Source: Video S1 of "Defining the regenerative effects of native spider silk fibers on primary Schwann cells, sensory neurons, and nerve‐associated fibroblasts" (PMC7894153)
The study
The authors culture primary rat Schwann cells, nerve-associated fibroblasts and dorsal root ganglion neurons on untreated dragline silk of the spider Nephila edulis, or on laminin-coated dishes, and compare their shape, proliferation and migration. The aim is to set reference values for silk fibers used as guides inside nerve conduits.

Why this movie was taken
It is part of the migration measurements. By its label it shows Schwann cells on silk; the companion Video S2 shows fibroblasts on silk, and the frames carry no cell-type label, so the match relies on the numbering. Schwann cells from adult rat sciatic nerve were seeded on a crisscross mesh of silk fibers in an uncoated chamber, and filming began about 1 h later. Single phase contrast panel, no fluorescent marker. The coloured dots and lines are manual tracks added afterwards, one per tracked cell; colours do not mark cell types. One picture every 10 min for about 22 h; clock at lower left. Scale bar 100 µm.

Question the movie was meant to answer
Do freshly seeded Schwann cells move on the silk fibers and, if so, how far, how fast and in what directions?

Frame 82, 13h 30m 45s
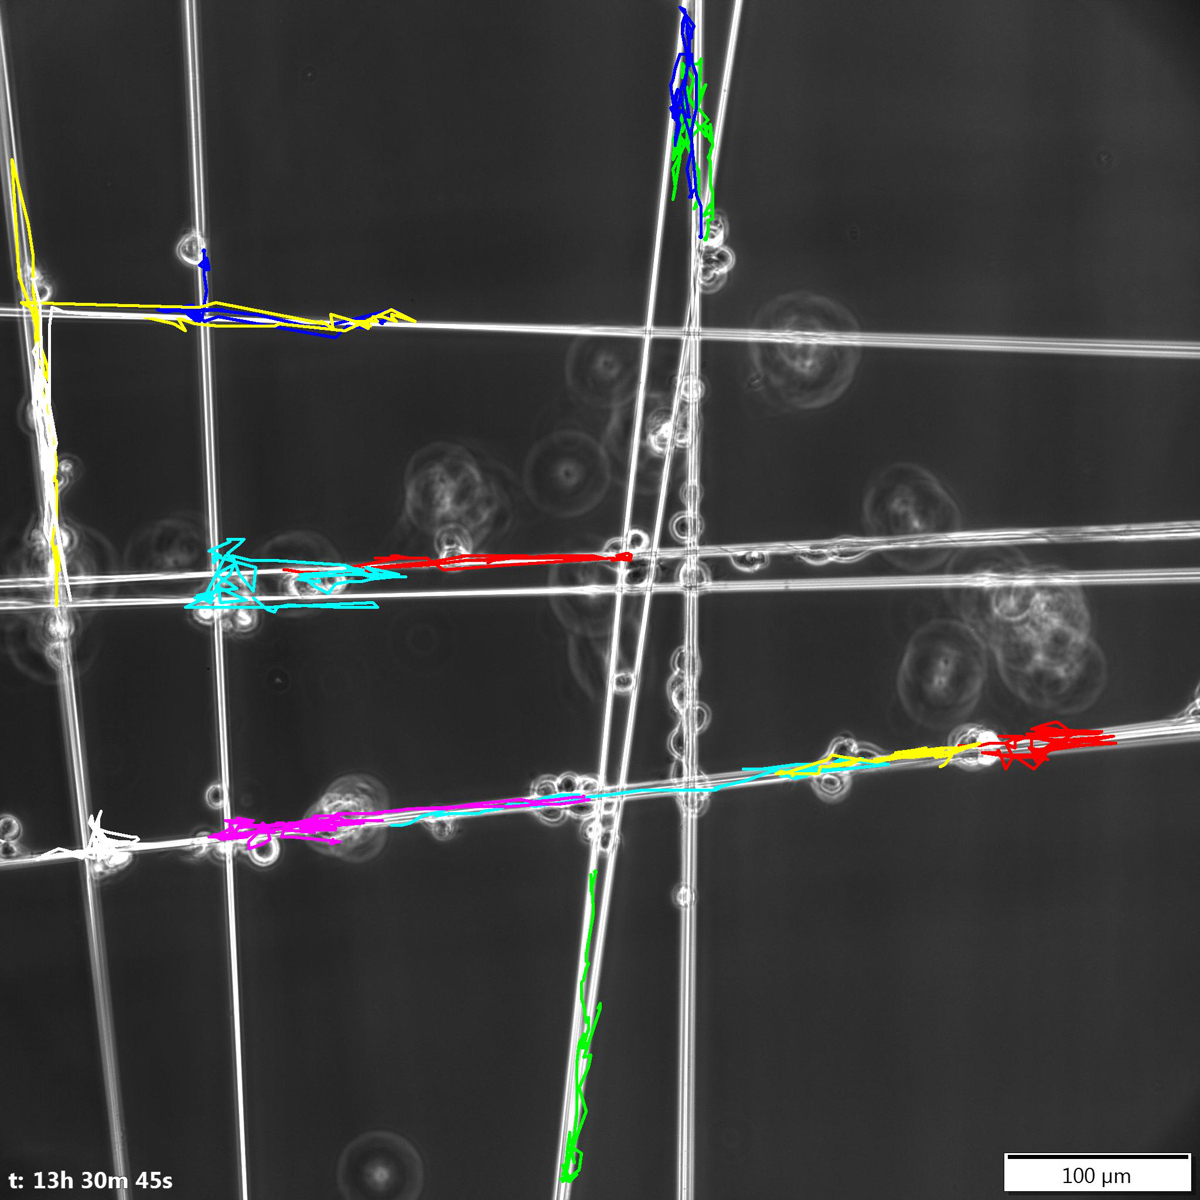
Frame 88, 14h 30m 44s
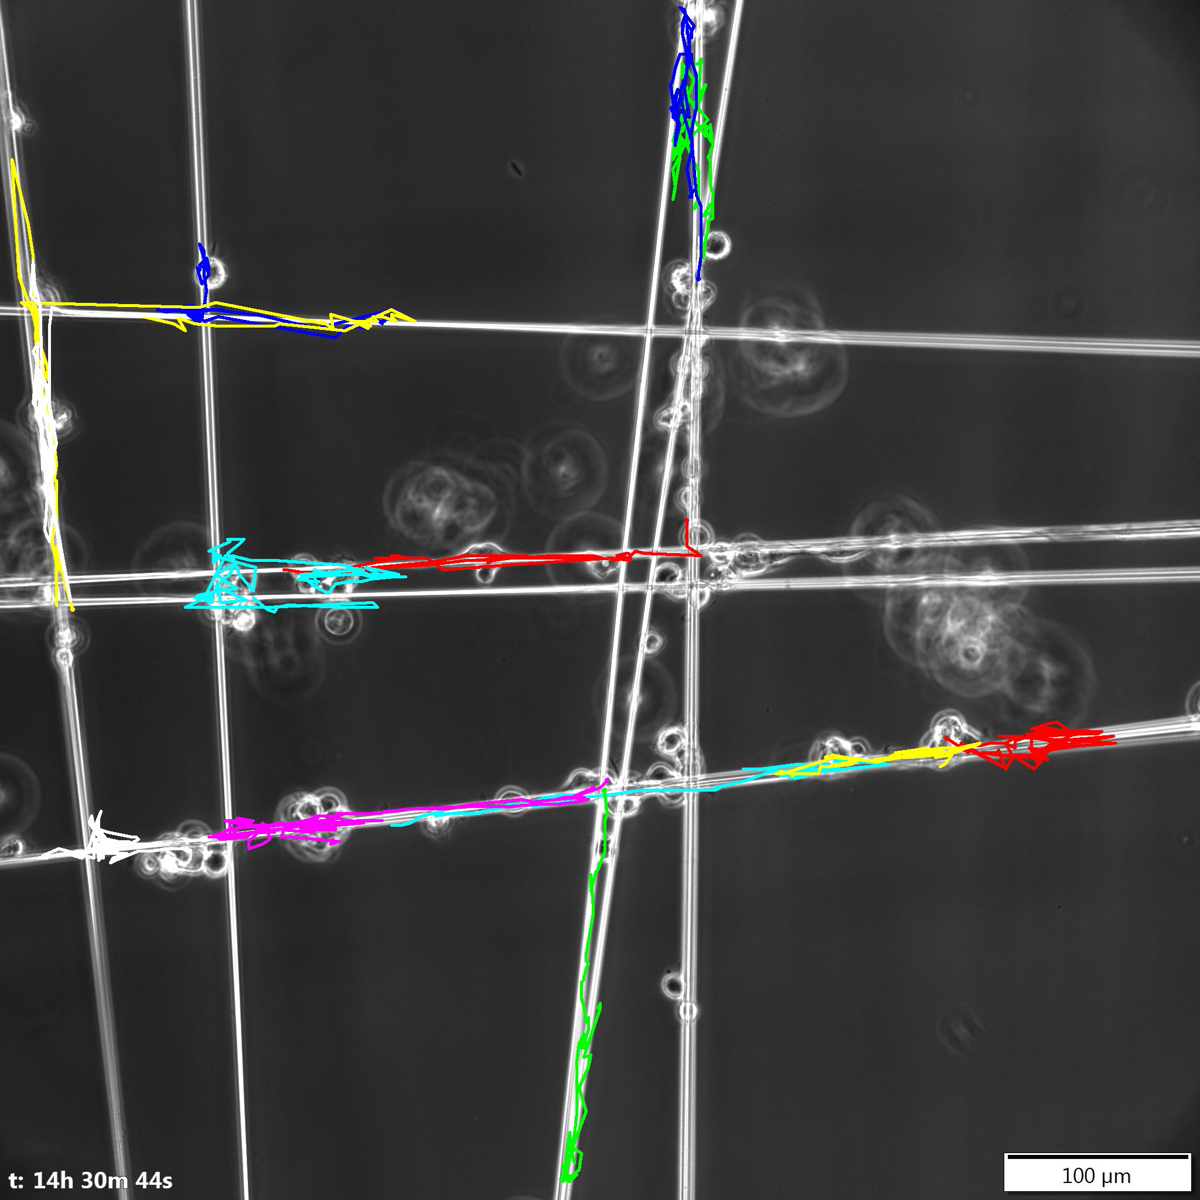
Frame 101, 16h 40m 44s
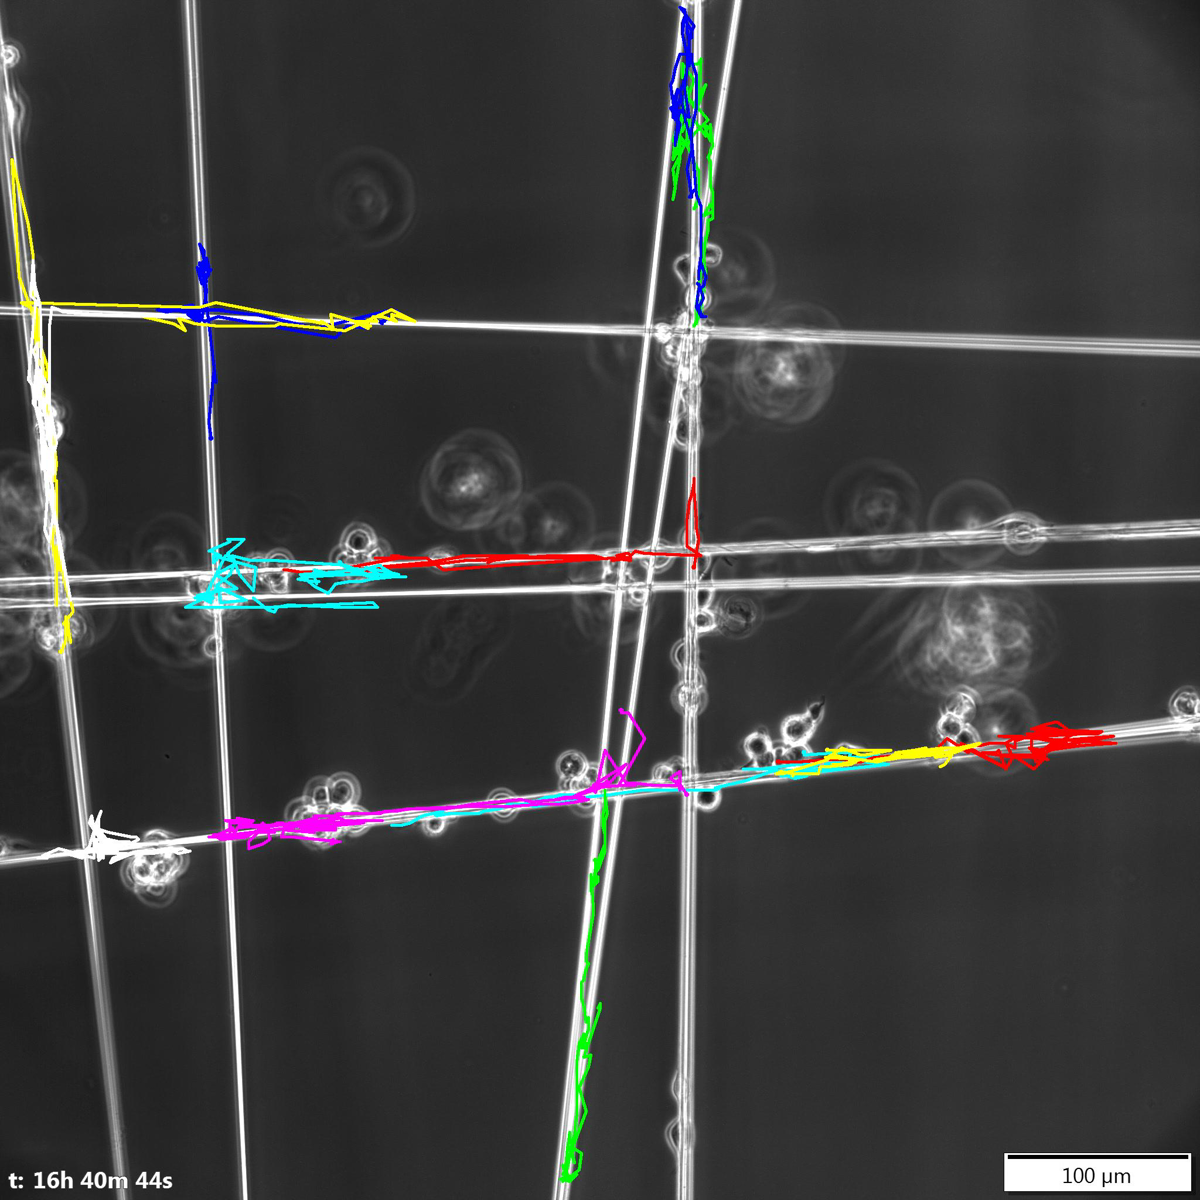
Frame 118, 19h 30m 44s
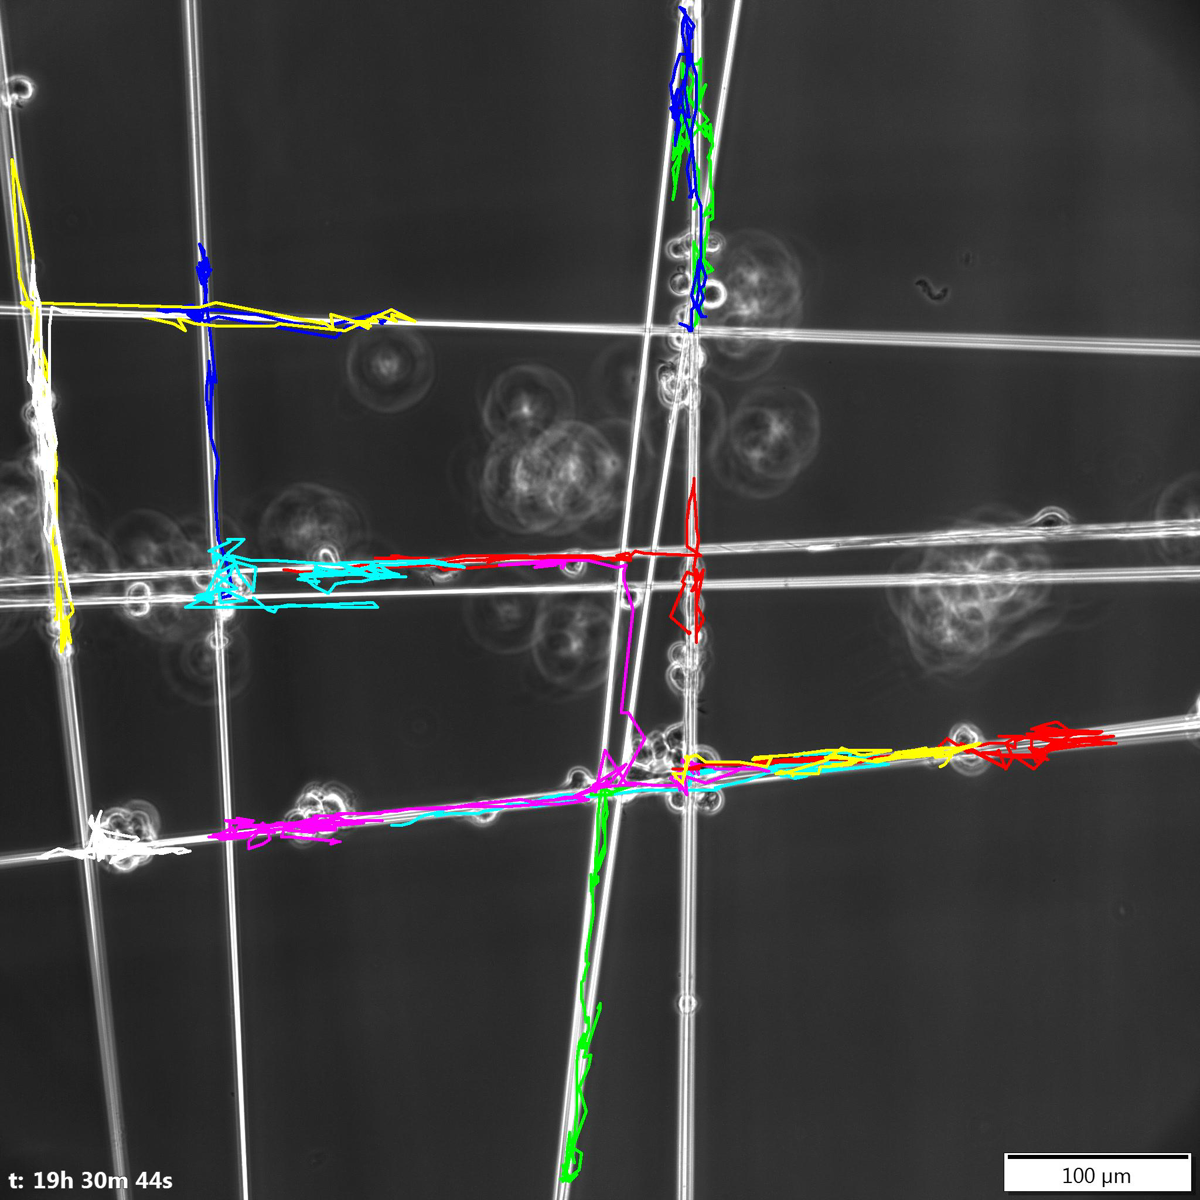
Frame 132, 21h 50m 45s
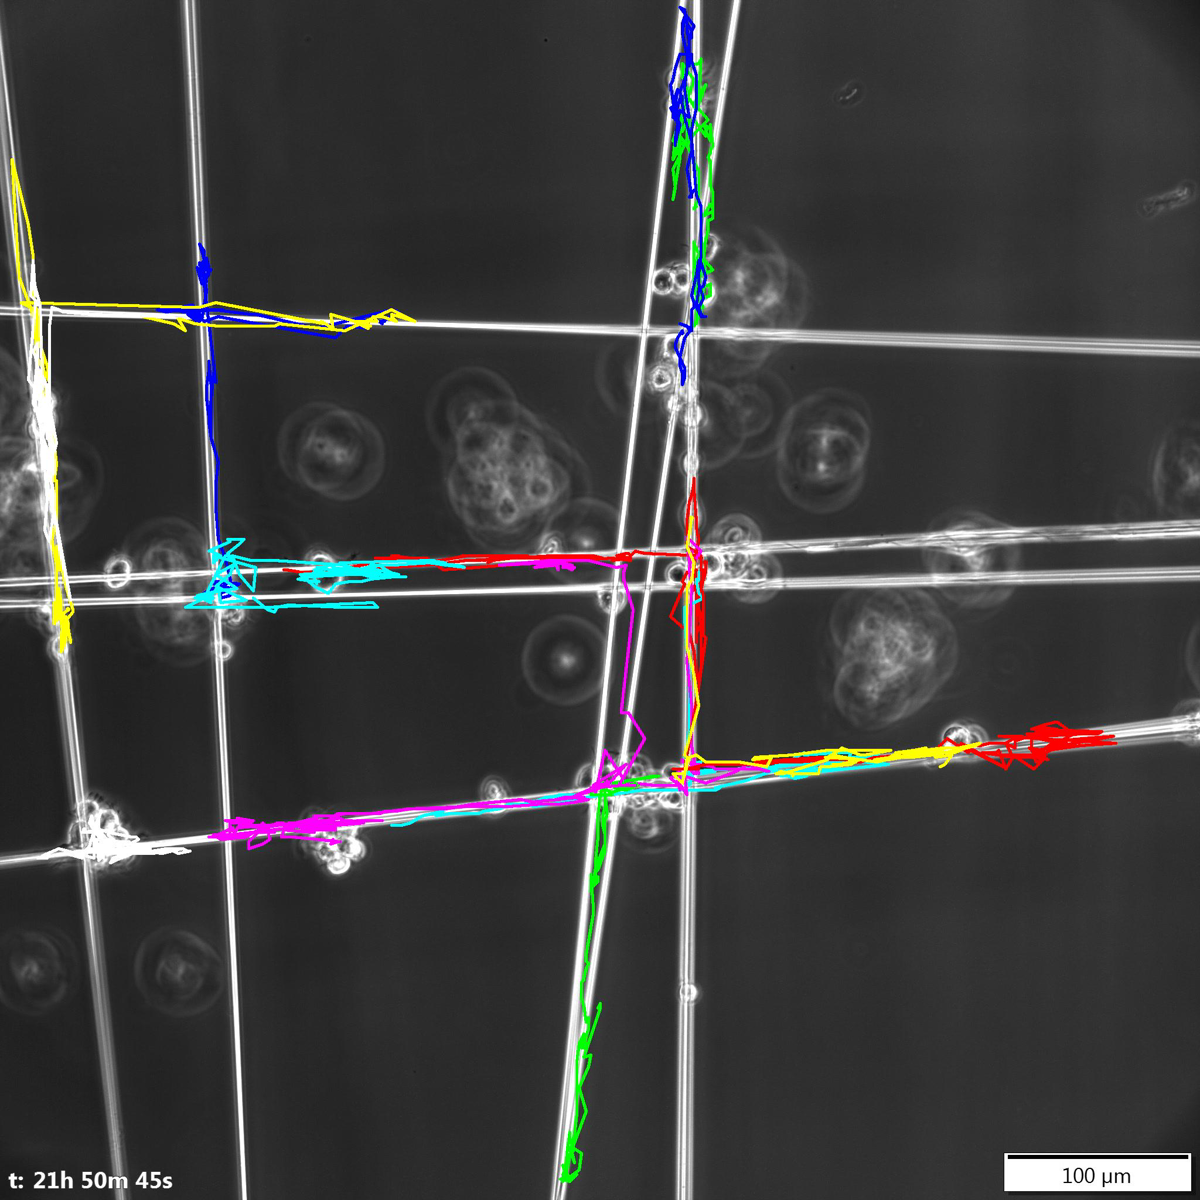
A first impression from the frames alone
Multicellular clusters repeatedly change sides of one fiber, as if rolling around it. The right-hand cluster of the pair stands mainly above the strand in frames 83–94, lies on both sides at frame 98, and is above again at 101–105. It is below at 109, above at 113 and 128, and below at 132. Its neighbour hangs below from about frame 87 to 113, surrounds the strand at 117 and stands above it at 120. Both clusters stay close to the same place along the fiber while doing this. A passive hanging clump should settle on one side, so repeated crossing suggests active turning about the fiber or repeated rearrangement of a few anchor cells. In other systems confined cell groups can rotate coherently. This would be motion around the silk that tracks along the fiber do not count.

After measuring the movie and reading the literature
One cell clump keeps switching fiber sides
One of two clumps of Schwann cells on a silk fiber repeatedly swapped sides over about eight hours; its outline was mostly not kept across the swaps, and single rounded cells or pairs swap sides too, so loose regrouping is likelier than rolling as a unit, although the cause was not tested.

What this movie cannot give comes first: there is no fixed control, no depth, no label and only one picture per 10 min, so neither rolling nor its cause can be tested.

What is seen is that one of two clumps of rounded Schwann cells repeatedly changes sides of a silk strand. From frame 83 on, the right clump's side index changes sign nine, seven or five times depending on the threshold. The large switches are plain in the frames: below at 106, above at 112, below at 132. The left clump crosses once in a sustained way, as it drifts into the next fiber, so 'both clusters, repeatedly' is not supported.

The index has faults. Fiber edges give it a constant signal, biased towards below, and the overlays hide more area above than below. Small changes near zero are not secure. Drift is at most about 3 px and the two clumps do not switch together, so the large switches are not stage movement or shared flow. The gravity argument fails: if the chamber lies flat, both sides of the strand in the picture are lateral.

Does the clump turn as a unit? Then its outline should be roughly mirrored across the strand. Two of seven switches match well (0.89, 0.92); five do not (0.65-0.77), and distant frames on opposite sides score 0.78. Cells come and go along the strand at 103-110, and cells stand on both sides in split stages. This favours loose rearrangement, weakly, because outlines may change in 10 min and the contact zone is hidden. The lower sharpness when centred fits both accounts.

A clump is not needed. A pair on another strand changes sides, and in Video S2 one rounded fibroblast body does so about eight times in fifteen intervals by eye, while another does not clearly do so. The S2 body stays round, so passive swinging of loosely held cells also remains possible.

The paper tracks cells in the plane and calls the movement rather uncoordinated. Coiling of single-cell protrusions around fibers is known, including a Schwann cell process around an axon; coherent rotation of spheroids is known too. What remains is a description of one clump. Depth imaging every 1-2 min with sparse nuclear labels, beside fixed clumps, would decide.

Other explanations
1) Turning of the whole clump around the strand as a unit, about 17%. For: 2 of 7 switches keep a mirrored outline; lower sharpness when centred (Spearman 0.49 right, P = 0.0003; left 0.27, P = 0.07), as when passing out of focus. Against: 5 of 7 do not; split stages; rearranging cells also pass out of focus. 2) Passive swinging of a loosely anchored clump, about 18%. For: no fixed control; the S2 body swaps sides within single 10 min intervals while staying round, which a loosely held body could do passively. Against: no correlation between neighbouring clumps, stable fibers, sides held for hours. Gravity does not decide: if the chamber lies flat (assumed), above and below in the picture are both lateral. 3) Artefact, about 5%: masking and fiber-edge bias affect small index changes, not the large visible switches. For the left cluster, contact or transfer at the fiber crossing is the simpler account of its one switch.

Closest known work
Nearest: PMC10497540 (opened in passages): protrusions of single cells coil around suspended fibers, one near-full turn in about 350 s, in both senses, and a Schwann cell process spirals around an axon. Same: motion around a fiber. Different: protrusions, not multicellular clumps. PMC10039078 (opened in passages): coherent persistent rotation of spheroids, no fiber; persistence is not shown here. PMC11836930 and PMC11468126 (opened in passages): rat Schwann cells on other spider silks, 10 min live imaging, speed and directness; no clusters turning around fibers in the passages found. PMC7894153 (source, opened): in-plane tracks only. Left as new: a description of one Schwann cell clump changing sides of a silk strand, without a mechanism.

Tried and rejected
Drift and shared flow: rejected. Rigid turning by pattern matching with in-plane rotation: no power. Mirror test: 2 of 7 for, 5 of 7 against. Bright body as marker: the automated peak hops between bodies. S2 side index: line offset and overlay; replaced by an eye count on consecutive frames. Bare-strand control: shows a constant edge signal and a bias, disclosed above. Searches for clusters rotating around fibers found no direct match.

